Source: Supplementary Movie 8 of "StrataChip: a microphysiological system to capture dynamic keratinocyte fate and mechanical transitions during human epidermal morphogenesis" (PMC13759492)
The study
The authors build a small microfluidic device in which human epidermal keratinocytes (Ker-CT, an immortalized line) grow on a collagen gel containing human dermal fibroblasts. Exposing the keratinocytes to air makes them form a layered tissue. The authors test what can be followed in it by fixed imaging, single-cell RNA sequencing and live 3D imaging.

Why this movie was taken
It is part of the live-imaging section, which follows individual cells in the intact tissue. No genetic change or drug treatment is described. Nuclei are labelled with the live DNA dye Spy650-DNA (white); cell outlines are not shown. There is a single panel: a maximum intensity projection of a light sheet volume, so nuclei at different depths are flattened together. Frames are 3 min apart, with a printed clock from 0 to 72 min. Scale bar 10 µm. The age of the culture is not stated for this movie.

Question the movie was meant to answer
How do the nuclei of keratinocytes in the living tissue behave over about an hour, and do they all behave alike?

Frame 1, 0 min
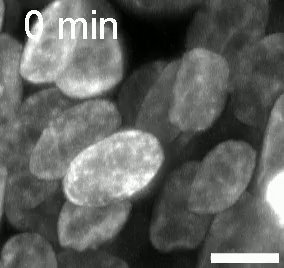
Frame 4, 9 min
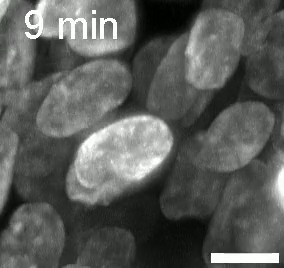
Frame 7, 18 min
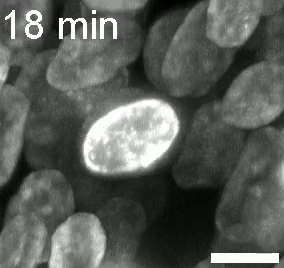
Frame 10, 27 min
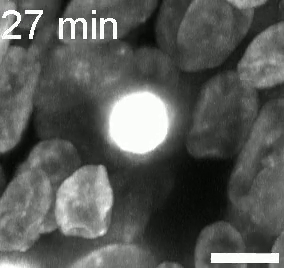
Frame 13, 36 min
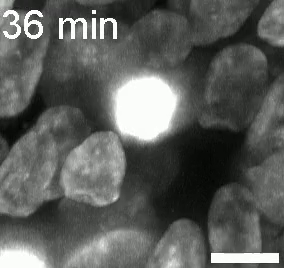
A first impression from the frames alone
Nuclear envelopes look front-rear polarised: irregularities repeatedly face the rear of the shared motion. The notes describe these edges one nucleus at a time, but together they form a pattern. Several nuclei have a rounder leading edge and a ragged, concave, squared or brightly folded trailing edge: the notched nucleus at 0-9 min, the folded one with a bright trailing corner at about 24-48 min, the concave oval at about 27-57 min, the jagged ridged nucleus at about 39-54 min, and the right-hand pair at about 45-57 min. Passive carriage by drift would not by itself set a common nuclear polarity. Inference: rear actomyosin, a perinuclear organelle, or drag from an adjoining layer may indent the rear of each nucleus, which would favour active migration or shear. There are exceptions: the upper-left oval is smooth, and one nucleus had a pointed front corner.

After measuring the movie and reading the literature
Some gliding skin-cell nuclei have dented rears
Four nuclei in this living skin model carry a dent, crease or ragged patch on their trailing side for about 9 to 54 minutes, but with only ten nuclei scorable at both ends, all moving the same way, a general front-rear difference is neither established nor excluded.

Whether these gliding nuclei share a smooth front and an irregular rear cannot be settled from this movie. All 13 measured nuclei travel in nearly the same image direction, so the rear is also one fixed side of the oblique light sheet, and only ten can be scored at both ends. Turning the sample, or finding cells moving another way, was not possible.

What is seen is narrower. Four nuclei carry a rear irregularity: one a concave bright rim, intermittently clear for up to 54 min, one a bright crease, one a ragged edge, one a notch for 9 min whose front is hidden. A fifth has a small corner that vanishes. Shapes mostly persist between frames, so they are not frame noise. Speeds differ: twelve nuclei move 1.46-2.51 um per 3 min and the strongly stained one 0.85, with both motions in the same frames. Depth is not recorded in this projection, so layering is inferred; in cross-sectional Movie 2 median speeds run from 0.40 um in upper layers to 0.81 um per 3 min at the base.

The scoring is mixed. One roughness measure favours the rear in 8 of 10 nuclei (p=0.02), survives a search over all axes (p=0.016), and is as strong in nuclei the first reader did not name. So picking striking examples is not a full explanation. But hull depth gives 6 of 10, a half-maximum outline 4 of 10, and none of twelve other settings reaches significance, although their counts often lean rearward. These negatives are weak: dents added to four of ten nuclei are found only 12-32% of the time.

Movie 2 does not repeat it. The trailing side is more concave in 37 of 79 tracks (p=0.21). Simulated notches would be detected 95% of the time if 40% of nuclei carried one, but 56% at 20%. A common dent in that plane is therefore unlikely; a minority, or a dent visible only from above, remains open.

I favour local denting in a crowded moving tissue (0.6) over rear-directed force in a subset (0.25) or an imaging effect (0.15). No cause was tested. Neither active migration nor shear follows from these shapes.

The passages read do not report it; Fig. 4c,d could not be opened, and the supplements viewed show no moving nuclei. Folded epithelial nuclei (PMC13650492), polarised envelope proteins (PMC7195445) and unequal keratinocyte layers (PMC7723264) are known; what is left is four keratinocyte nuclei in one movie.

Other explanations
1. Rear indentation by actomyosin, an organelle or layer shear in a subset of nuclei: about 0.25. For: four rear-featured nuclei, first roughness measure 8/10, fast and slow nuclei side by side. Against: measure-dependent; 37/79 in Movie 2. No test of cause was possible.
2. Imaging or projection effect tied to the oblique light sheet (38 deg) or background: about 0.15. For: rear is always the same image side; edges are wider at the rear in the four most affected named nuclei (concave, folded, ridged, UR oval), in R oval and in the slow bright one, and the slow nucleus is also rougher at its rear. Against: across the 10 nuclei edge width splits 5/5; roughness correlates only weakly with outside brightness (0.14-0.15, half-maximum measure). Needs the sample rotated; cannot be run.
3. Motion as pure stage drift (a question about motion, not an alternative cause of the shape): cannot explain unequal speeds in one field, but a shared drift component in Movie 8 cannot be excluded. In Movie 2 the substrate band shifts 31 px over 60 frames against 229 px for nuclei; its flecks are F-actin signal, not a certified landmark.

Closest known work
Nearest for shape: PMC13650492 (opened; abstract): wrinkles, inward folds of the nuclear envelope, in MCF10A cells, more frequent with density and tied to geometry. Same: folded epithelial nuclei; differs: not keratinocytes, no front-rear axis in the passages returned.
Nearest for polarity: PMC7195445 (opened): front-rear bias of nuclear-envelope proteins in RPE1 cells. Same: front-rear axis of the nucleus; differs: protein position, not shape, single cells.
PMC7723264 (opened): basal keratinocytes migrate into mouse scratch wounds while suprabasal ones stay. Same: layers move unequally; differs: wound, no nuclear shape in the passages read.
PMC12746711 (opened): rear-facing centrosome and Golgi in collectively migrating mammary cells; no nuclear dent in the passages read.
PMC11338266 (opened): nuclear deformation of cancer cells in channels.
Left as new: four keratinocyte nuclei with lasting rear-facing irregularities in one movie; a population polarity is not established.

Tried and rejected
My first filing called the pattern 'not real'. Withdrawn: the added power test shows the Movie 8 nulls are weak (12-32% for 4 of 10 dented nuclei), and I had left out that the first roughness measure survives the axis search (p=0.016) and is not weaker in unnamed nuclei. Also withdrawn: 'half-maximum outline is independent' (it starts from the same contour) and 'movement over a nearly still substrate' as certain. The earlier power of 0.905 assumed half of nuclei notched; a check gives other fractions. Measures tried: ellipse residual, hull depth, roughness, rim brightness; rotation and axis nulls, edge width; half-maximum; 12 settings. In unlinked Movie 2 objects the leading side is more concave (0.477 v 0.397, p=0.0098), with repeated sampling of the same nuclei.

